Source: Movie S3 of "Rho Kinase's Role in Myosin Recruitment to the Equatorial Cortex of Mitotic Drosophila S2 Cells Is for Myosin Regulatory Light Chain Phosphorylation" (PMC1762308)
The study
The authors work with cultured Drosophila S2 cells and ask what phosphorylation of the myosin II regulatory light chain (RLC) does in cell division. They express GFP-tagged RLC versions written with alternative codons, so that double-stranded RNA can remove the cell's own RLC but leave the tagged one.

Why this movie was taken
It is one of a set comparing RLC versions. Here the two phosphorylation sites, T20 and S21, are replaced by glutamate (RLC-E20E21-GFP), a change meant to mimic permanent phosphorylation. The cells were treated with dsRNA for 5 days to deplete the endogenous RLC. Green is RLC-E20E21-GFP, reporting myosin II; red is mRFP-alpha-tubulin, reporting microtubules. Live epifluorescence, 100x objective, single panel with both colours overlaid, one image every 20 s, played at 10 frames/s. Filming covers mitosis. No clock or scale bar is visible in the two frames checked.

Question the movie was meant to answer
When this RLC version replaces the normal one, where is the myosin signal over time, and what does the cell do during division?

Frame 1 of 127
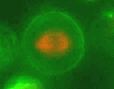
A Drosophila S2 cell is in mitosis, and its division will depend on myosin II, the motor that slides actin filaments to tighten the cortex. Each myosin carries a regulatory light chain (RLC). In other work, phosphorylation of the RLC, by Rho kinase among others, promotes filament assembly and motor activity. At anaphase, signals from the spindle activate Rho at the equator, and myosin and actin build the contractile ring there. In this cell, glutamates at positions 20 and 21 stand in for the phosphates, and the endogenous RLC has been depleted. The test is whether myosin locked in a phosphorylated-like state still finds the equator at the right time and drives furrowing, or whether it loses that spatial control.

The cell is probably in metaphase: it is round, and tubulin forms a compact bipolar spindle whose two dense halves flank a dimmer central band, probably where the unlabelled chromosomes sit. RLC-E20E21-GFP is diffuse in the cytoplasm and also lines much of the cortex as a thin, uneven rim, with no band at the future equator and no furrow. Some myosin is therefore at the cortex before any visible spindle elongation, perhaps because the mimic bypasses the need for kinase, though one frame without a normal-RLC control cannot show that.

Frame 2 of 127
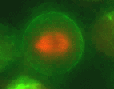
The cell still appears to be holding in metaphase: over these 20 s the spindle neither lengthens nor splits, and the dimmer band between its two tubulin-rich halves stays in place. A steady length does not mean a static structure. In other work, metaphase spindle microtubules keep turning over and fluxing toward the poles while motors balance the forces along them.

RLC-E20E21-GFP keeps the same thin, uneven cortical rim, so this myosin pool lasts at least from one image to the next. The rim runs past one spindle pole as well as along the flanks, so myosin is not yet confined to the equator, and the cell stays round without a furrow. The tubulin signal rises and the RLC signal falls in neighbouring cells too, so this is probably a change in exposure or display rather than microtubule growth or myosin leaving the cytoplasm.

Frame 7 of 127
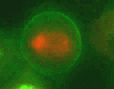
The cell is probably entering anaphase. The spindle holds its compact form for roughly the first 40 s, then over the last minute its tubulin draws back toward the poles. The gap between the two halves widens, and the pole-to-pole distance grows slightly. Loss of tubulin from the middle fits kinetochore fibres shortening as they pull sister chromatids apart (anaphase A), with elongation (anaphase B) just starting. In other work, this switch follows separase cutting cohesin and the fall of Cdk1 activity. The chromosomes are unlabelled, so their separation is inferred. One half dims more than the other, perhaps because the spindle tilts out of focus.

RLC-E20E21-GFP has not visibly followed: myosin still lines the flanks and the cortex beyond one pole, with no equatorial band or furrow. The phosphomimic has therefore not triggered early furrowing here. The equatorial Rho signal, which normally depends on anaphase microtubules and centralspindlin, has probably not yet built up.

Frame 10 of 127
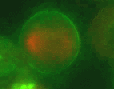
Anaphase is now well supported: over this minute the spindle poles move apart by roughly a third while the cell barely widens. This is anaphase B elongation, and it happens steadily from image to image. In other Drosophila cells, kinesin-5 slides overlapping interpolar microtubules apart, and cortical dynein may also pull on astral microtubules. One pole travels more than the other, partly because the whole cell drifts that way. Tubulin in the brighter half shrinks to a short plate across the spindle axis, and the midzone keeps fading. This fits kinetochore fibres shortening and losing polymer, with no dense central spindle visible yet, although bleaching or focus may add to the dimming.

RLC-E20E21-GFP stays along both flanks and strongly beyond the pole with weaker tubulin. Myosin has therefore neither cleared from that pole nor concentrated at the equator, and no furrow has formed. Recruitment still lags chromosome-separating movements, probably because equatorial Rho signalling is only beginning.

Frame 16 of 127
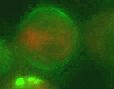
The cell is now starting to confine its myosin to the equatorial half of the cortex. RLC-E20E21-GFP fades from the cortex beyond the weaker-tubulin pole, mostly during the second minute, but persists along both flanks as broad arcs, the stronger one thickening and reaching toward that pole. These flanks stay fairly sharp, so defocus alone is unlikely to explain the polar loss. The phosphomimic can therefore still redistribute during anaphase, which suggests that RLC phosphorylation need not be the local cue. Equatorial Rho may instead act through actin or other factors, while polar relaxation or cortical flow removes myosin from the pole; these images cannot separate those routes.

Pole separation has largely paused. Tubulin in the brighter half spreads inward, and a faint strand now spans the midzone, probably early central-spindle bundles, which in other work carry centralspindlin and help activate Rho. The cell stays round with no furrow, so myosin patterning precedes visible constriction.

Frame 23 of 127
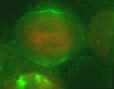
The cell is now building its contractile ring and beginning to narrow at the equator. The broad RLC-E20E21-GFP arcs brighten, and over roughly the last minute one shortens into a compact band midway between the poles. Its brightest part was previously nearer the weaker-tubulin pole, so myosin may flow along the cortex toward the equator; local recruitment with loss at the edges would look similar. The opposite arc strengthens but stays broader, so assembly is uneven around the ring.

The distance between the two flanks falls by about a tenth while the cell lengthens along the spindle axis. The first flank flattens without a clear notch, which fits early equatorial tension pushing cytoplasm toward softer poles.

Tubulin withdraws from the formerly brighter pole and extends as strands through the midzone. This strengthens the case for central-spindle bundling, which probably sustains equatorial Rho. The phosphomimic can thus both concentrate at the equator and accompany the onset of constriction.

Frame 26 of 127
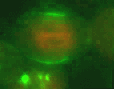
The contractile ring is now tightening from both flanks, and narrowing continues steadily, with the equatorial width falling by roughly another tenth over this minute. The compact RLC-E20E21-GFP band flattens the cortex beneath it and moves inward a little farther than the opposite flank. There, myosin sharpens into a thin arc that stays broad and still bulges outward, so the ring remains uneven. The cell extends along the spindle axis, as expected if equatorial tension displaces cytoplasm toward softer poles. A faint myosin spot travels outward with one pole, so polar clearance is nearly but not fully complete.

Tubulin now spans the midzone as one continuous bundle, with a fainter one beside it, which supports central-spindle assembly. In other work, such overlapping bundles concentrate centralspindlin and help sustain equatorial Rho; that link is inferred here. The myosin bands lie alongside this midzone, so the phosphomimic assembles at the right place and is compatible with contraction, although residual endogenous RLC could contribute.

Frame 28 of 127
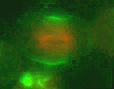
The contractile ring keeps tightening at about its earlier pace: the distance between the two RLC-E20E21-GFP bands falls by roughly another 7% in these 40 s. Almost all of the absolute movement is on the side of the compact band, where the myosin-lined cortex goes from flat to slightly indented. That is the first hint of a furrow, and it fits myosin pulling on actin beneath the membrane.

The opposite arc barely moves, but the central spindle and the faint polar myosin spot shift toward it. The dividing cell may be drifting that way and masking its ingression, so the ring need not be contracting on one side only. That arc also flattens slightly at one end.

Tubulin stays bundled across the midzone, between the myosin bands, and the fading polar spot is consistent with continued polar clearance. The phosphomimic thus remains equatorial as the cortex advances, so constant charge at these sites has not blocked early constriction.

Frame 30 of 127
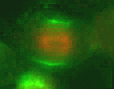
The contractile ring continues to close at nearly its earlier rate, with the two RLC-E20E21-GFP bands coming about 6% closer in 40 s. The compact band again advances inward, while the opposite arc slips slightly outward. The central spindle shifts in the same direction as both, which strengthens the case that whole-cell drift is masking ingression on the second side.

Myosin is also becoming more concentrated. The broad arc brightens along its middle and its ends fade and shorten, while the compact band develops a brighter focus with a thinner tail. Filaments probably gather as the actin network contracts, although new recruitment or focus could contribute. Constant negative charge at the RLC sites is therefore compatible with continued ring compaction.

The central spindle is compacting at the same time: midzone tubulin brightens by about a fifth and its extent along the axis shortens by roughly a seventh, while tubulin in neighbouring cells holds steady. This fits interpolar microtubules gathering into denser bundles, though better focus could add to it. The main bundle keeps denser ends around a dimmer centre, so the gain is uneven along its length.

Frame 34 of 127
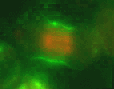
The contractile ring is now clearly closing from both sides: the RLC-E20E21-GFP bands come about 12% closer in 80 s, roughly the earlier pace. The previously lagging arc advances inward and loses most of its outward bulge while the central spindle stays nearly level between the bands. This supports the earlier idea that drift was masking its ingression. The compact band moves in most at the end nearer the faint polar myosin spot.

Both bands, the tubulin bundle and the polar spot tilt in the same sense, so the dividing cell is probably rotating slightly, and uneven ring tension may add to the slant. The myosin bands do not shorten further, so motor-driven constriction is outpacing visible compaction along the cortex.

Tubulin refills the dim centre of the midzone and its dense ends draw closer, which argues against the bundle having broken down. Central-spindle microtubules are probably consolidating as the furrow narrows around them, though focus may contribute.

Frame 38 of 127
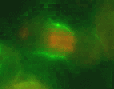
The contractile ring is still closing, and perhaps a little faster: the RLC-E20E21-GFP bands come roughly 15% closer in 80 s, slowly at first and then mostly over the middle 40 s. The formerly lagging arc now makes most of the advance toward the nearly level central spindle, so ingression has switched sides, probably because tension or cortical resistance varies around the ring. This arc becomes fuzzier, perhaps from tilt or focus. The compact band keeps its bright focus but bows outward, its far end curving around the midzone.

Central-spindle tubulin shortens slightly along the axis and fills in, which supports consolidation of the bundles. A separate tubulin focus near one pole brightens and moves inward, probably a centrosomal aster coming into focus. At the other pole the myosin spot gives way to a faint oblique line, perhaps cortex at a neighbour contact. Some polar myosin may therefore remain, but the phosphomimic stays predominantly equatorial while constriction proceeds.

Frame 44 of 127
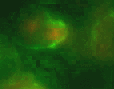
The contractile ring keeps constricting steadily, with the RLC-E20E21-GFP bands coming more than a quarter closer over 120 s. Myosin now also extends around one side of the midzone, linking the two flanks in a curved band. This suggests one continuous ring, probably seen obliquely as the dividing cell tilts, though newly assembled cortical myosin could add to it. Each flank keeps a bright focus at the furrow. On one daughter, a weaker tail of myosin angles away from the ring, giving the furrow a clearer shoulder.

Central-spindle tubulin narrows and shortens into a compact mass inside the ring, probably as constriction gathers the bundles. The tubulin focus in that daughter, probably its aster, also moves closer, so tilt may exaggerate the shortening.

The faint line beyond the other pole now reads as a long curved margin, probably a neighbour's cortex, which weakens the earlier case for residual polar myosin. The phosphomimic therefore stays with the ring through substantial constriction.

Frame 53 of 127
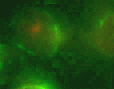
The dividing cell has turned so that its furrow is seen differently, and ring closure can no longer be measured reliably. During the first minute, RLC-E20E21-GFP sharpens into one curved band linking both flanks, which strengthens the case for a continuous ring. The band then straightens and fades, especially along its lower half, without its ends clearly coming closer. A tilted ring leaving focus would look like this, but slower constriction, partial disassembly or early relaxation could too.

The visible daughter rounds out behind the band. Its weak myosin tail separates from the ring and remains as a thin arc on the cortex, so some phosphomimic lies outside the furrow.

Central-spindle tubulin first thins against the ring and then largely fades, while the daughter's tubulin focus becomes compact and bright, mostly in the last 40 s. This supports an aster moving into focus, perhaps with microtubule regrowth around the centrosome. The second daughter is only a dim haze, so completed cytokinesis cannot be inferred.

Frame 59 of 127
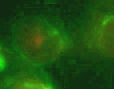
The dividing cell is losing its continuous myosin band at the furrow, but these views do not show whether the ring is closing, breaking up or just tilting further. RLC-E20E21-GFP first fades from the lower part of the band and, over the middle of the interval, the rest tilts into a shorter oblique line. In the last 40 s this resolves into two foci, which then dim and blur. They could be two edges of a smaller ring or remnants of a dispersing one. The visible daughter now tapers toward them, which argues against full relaxation of the furrow.

The daughter's tubulin focus persists as it shifts with the cell, supporting the aster interpretation. Faint tubulin beside the lower myosin focus may be central-spindle remnant. Meanwhile, the far cortical myosin arc thins and fades, so that pool outside the furrow was not stably retained, although focus may contribute. Without a clear second daughter or intercellular bridge, completion remains unproven.

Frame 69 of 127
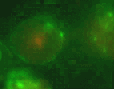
The visible daughter is rounding up, and its furrow myosin is collapsing into separate cortical patches. Over the first half of the interval, RLC-E20E21-GFP reforms as a short oblique band on the furrow-side cortex, then splits into an upper patch, which ends diffuse, and a compact focus that sharpens over the last minute. The two end no closer than they began, which weakens the reading that they are edges of a closing ring. They could be remnants of a spent ring, and the compact one perhaps a midbody-ring remnant, but no tubulin bridge is visible.

The taper toward the furrow disappears as the margin becomes smoothly convex. Separation, furrow relaxation or further rotation could each do this. The tubulin focus stays put, as expected for a centrosomal aster, while the faint tubulin near the furrow fades.

The far cortical arc returns, so its earlier fading was probably focus rather than loss. A neighbour's myosin arc also breaks into spots, so patchiness is not specific to division.

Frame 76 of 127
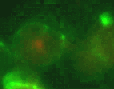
The visible daughter keeps a small, stable myosin remnant at its furrow side while the rest of that cortex loses RLC-E20E21-GFP. The compact focus stays at the margin for all 140 s, whereas the diffuse upper patch shrinks to a faint spot. In the second half, the margin beside the focus draws out slightly again, with a faint tubulin-containing haze reaching beyond it. Persistence at this tip modestly supports a midbody-ring remnant, but no distinct microtubule bridge is resolved and separation remains unproven. The tubulin focus persists near the cell centre, as expected for a centrosomal aster.

Along that line, a dim, rounded tubulin-containing body becomes visible between the daughter and the adjacent cell. It could be the second daughter lying out of focus, or a lobe of the adjacent cell.

The adjacent cell's myosin changes more abruptly: its small peripheral focus becomes a large, intense, tubulin-poor ball within one 20 s step. A contracting bleb that recruits myosin could do this, but so sudden a jump may equally be a lobe or cell fragment moving into focus. It is not evidence about the dividing cell's ring.

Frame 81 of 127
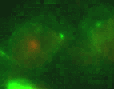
The visible daughter is drawing away from its furrow-side tip, which seems to be held in place. The tubulin focus, probably its aster, moves away along with the cell body while the compact RLC-E20E21-GFP focus barely shifts. Their separation grows by roughly a fifth, and the daughter tapers into a blunt point at the myosin. This fits a tip tethered by a midbody remnant or an adhesion, although rotation could add to the shape. The focus stretches into a short streak along the margin, weakens, then is compact and bright again in the last 20 s; refocusing or renewed contraction could explain that. No tubulin bridge is resolved, so separation remains unproven, and the upper myosin patch has nearly gone.

The adjacent cell's myosin-rich ball swells and dims over about a minute, leaving a small spot as tubulin-containing cytoplasm moves in beneath it. A bleb re-expanding after contraction would dilute its myosin this way, but defocus could contribute. Steady contraction of that lobe now looks unlikely.

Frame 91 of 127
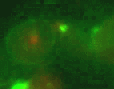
The visible daughter rounds off at its former furrow tip, and its myosin remnant disappears for a time before a much larger one appears nearby. Over the first 100 s, the compact RLC-E20E21-GFP focus slides along the margin and back toward the cell body, so the tip is less firmly tethered than I suggested. The focus then fades and the taper becomes blunt. In the last 40 s, an intense myosin ball appears near the same site, with a tubulin-rich patch on its daughter-facing side.

That pairing is the best support yet for a midbody: a spent contractile ring beside the remains of the central spindle. So sudden a return probably reflects refocusing rather than fresh assembly, but a contracting bleb could also hold dense myosin. No continuous microtubule bridge is resolved, so separation remains unproven.

The tubulin focus persists, supporting an interphase-like aster. The cell facing the tip regains a patch of cortical myosin, but whether it is the sister is unclear.

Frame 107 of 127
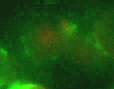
The daughter moves up toward the myosin–tubulin pair at its edge, and the pair persists. Over these 5 min the aster and far cortex advance together, perhaps helped by a neighbour crowding in behind, while the tubulin patch stays almost in place. The aster-to-patch distance therefore shortens by roughly a fifth. RLC-E20E21-GFP moves with the cell, from overlapping the patch to its far side, so the two are linked but not one fixed body.

Dense myosin stays beside the patch for about the first 3 min, then loses most of its brightness within about 40 s, and a weaker focus returns at the end. The patch and the aster blur and dim with it and then partly recover together, so focus probably explains much of the change. Myosin on the far cortex is sharp around the same time, which argues against uniform defocus; that arc later breaks into spots. The patch is distinct again by the end, as expected for a lasting midbody bundle seen obliquely, although a contracting bleb is not excluded.

A dim tubulin-containing body also becomes clearer between the daughter and the facing cell. The sister may therefore lie there, out of focus, rather than being the facing cell, whose cortical myosin rearranges. No microtubule bridge is resolved, so separation remains unproven.

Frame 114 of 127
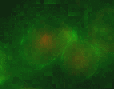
The visible daughter now lies beside a second rounded cell that has its own tubulin focus, probably an aster, so a two-cell outcome of this division looks more likely. This cell sharpens gradually out of the dim body between the daughter and the facing cell, mainly in the second half of the interval, and refocusing or cell rotation probably explains its appearance. A thin curved line of RLC-E20E21-GFP develops between the two cells, with a notch at one end, as expected for apposed cortices. This strengthens the case that it is the sister and that the facing cell is a neighbour beyond it.

The myosin–tubulin pair sits at the other end of this contact, where a midbody would be expected. The tubulin patch first brightens, and RLC-E20E21-GFP beside it resolves into two close foci, which could be the two edges of a small ring. The patch then fades over the last 40–60 s while the daughter's aster stays bright, and the myosin softens into a cap. The pair may be tilting out of focus or losing tubulin, and a myosin-lined bleb could look similar, so the fading alone does not decide between them.

The daughter's lower cortex also gains a thin myosin arc. The crowding neighbour withdraws, perhaps giving the cells room to settle. Sister identity and abscission remain inferred, because the second cell was seen only as haze and no bridge is resolved.

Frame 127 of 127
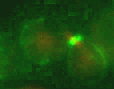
The two daughters are now joined by what is probably a midbody, so constriction appears to have run nearly to completion. Over the first 140 s, RLC-E20E21-GFP at their contact resolves from a diffuse cap into paired foci, then an intense two-lobed mass. Tubulin beneath it sharpens into one straight bundle that runs through the myosin and out on both sides, one end reaching into the second cell, and the arrangement lasts for the final 2 min. The bundle is about a quarter as long as the original cell was wide. Myosin lies across its middle and spans about a fifth of the starting equatorial width, an upper limit because the signal saturates. In other work, the midbody ring forms after the contractile ring closes and encircles densely packed microtubules (PMC7575755), and two lobes flanking the bundle fit such a ring seen from the side. This favours a midbody over a bleb and makes the second cell very probably the sister. Refocusing probably explains much of the sudden brightening.

The tubulin foci move apart only slightly, by under a tenth overall after a larger excursion, mainly as the sister shifts away, while myosin remains along her far cortex. Both foci end blurred, so focus limits that measure.

The phosphomimic thus supports, or at least permits, equatorial recruitment and furrowing through to a narrow bridge, subject to residual endogenous RLC. Abscission is not shown.

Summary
Cytokinesis couples spindle position to cortical contraction: in other work, anaphase microtubules and centralspindlin activate Rho at the equator, where actin and myosin II form a ring. In S2 cells, the first myosin recruitment is reported to need Pebble, Rho1 and Rho kinase but not centralspindlin (PMC4029619). This cell begins in probable metaphase, with RLC-E20E21-GFP lining much of its rounded cortex. Spindle tubulin draws toward the poles by about 2 min and the poles separate by 3 min, indicating anaphase. By 5 min myosin fades from one polar cortex, and by 7 min 20 s it forms equatorial bands as the cell begins to narrow. Over the next 5 min the bands come roughly two-fifths closer, while midzone tubulin brightens and compacts between them into a probable central spindle. After about 15 min, rotation and defocus hide ring closure. A compact myosin remnant persists at one daughter's furrow side until about 28 min, then returns near the same place with a tubulin patch, and the pair is followed, with fluctuations in focus, to the end. By 42 min, dense myosin lies across the middle of one straight microtubule bundle between two cells, probably daughters joined by a midbody.

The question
The movie answers most of this. Myosin location is clear early on: RLC-E20E21-GFP is on the cortex before anaphase (frame 1), leaves one polar cortex (frames 10 to 16), concentrates at the equator (frame 23) and stays there as the cell constricts (frames 26 to 44). Final closure is not seen directly, because the ring turns and leaves focus from frame 53. Frame 127 supports constriction to a narrow bridge, with myosin at a probable midbody spanning about a fifth of the starting width, but abscission is not shown. In the companion movies, normal RLC forms the same equatorial bands and closes to a single bar, the non-phosphorylatable version forms neither band nor furrow, and this mimic still reaches the equator and a midbody after Rho kinase depletion. Together these favour phosphorylation-like charge as sufficient for recruitment and furrowing. Each is a single cell, and neither depletion nor full replacement is measured here.

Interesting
1. Polar myosin clears despite fixed negative charge (frames 10 to 16). Local RLC dephosphorylation may therefore be unnecessary, with flow, actin loss or turnover removing myosin instead. I am confident of the clearance, which happens mainly in the second of those two minutes, but not of its mechanism. Photobleaching, single-particle tracking and an actin marker in depletion-verified cells could separate these routes.

2. The faster-moving side of the furrow switches (frames 26 to 38): the compact band makes nearly all the early advance and the opposite arc most of the later one. Ring tension or cortical resistance may vary around the equator, but drift and tilt make confidence in that cause low. Three-dimensional imaging of several cells, followed by local laser cuts, would test this.

3. Dense, two-lobed myosin lies across a microtubule bundle late on (frame 127), as it does in the companion mimic movie. The spent ring may persist at the midbody, or the mimic may slow its disassembly. I am confident of the arrangement, but not of slowed disassembly. Comparing myosin lifetime and abscission time with normal RLC, using anillin and membrane markers, would test it.

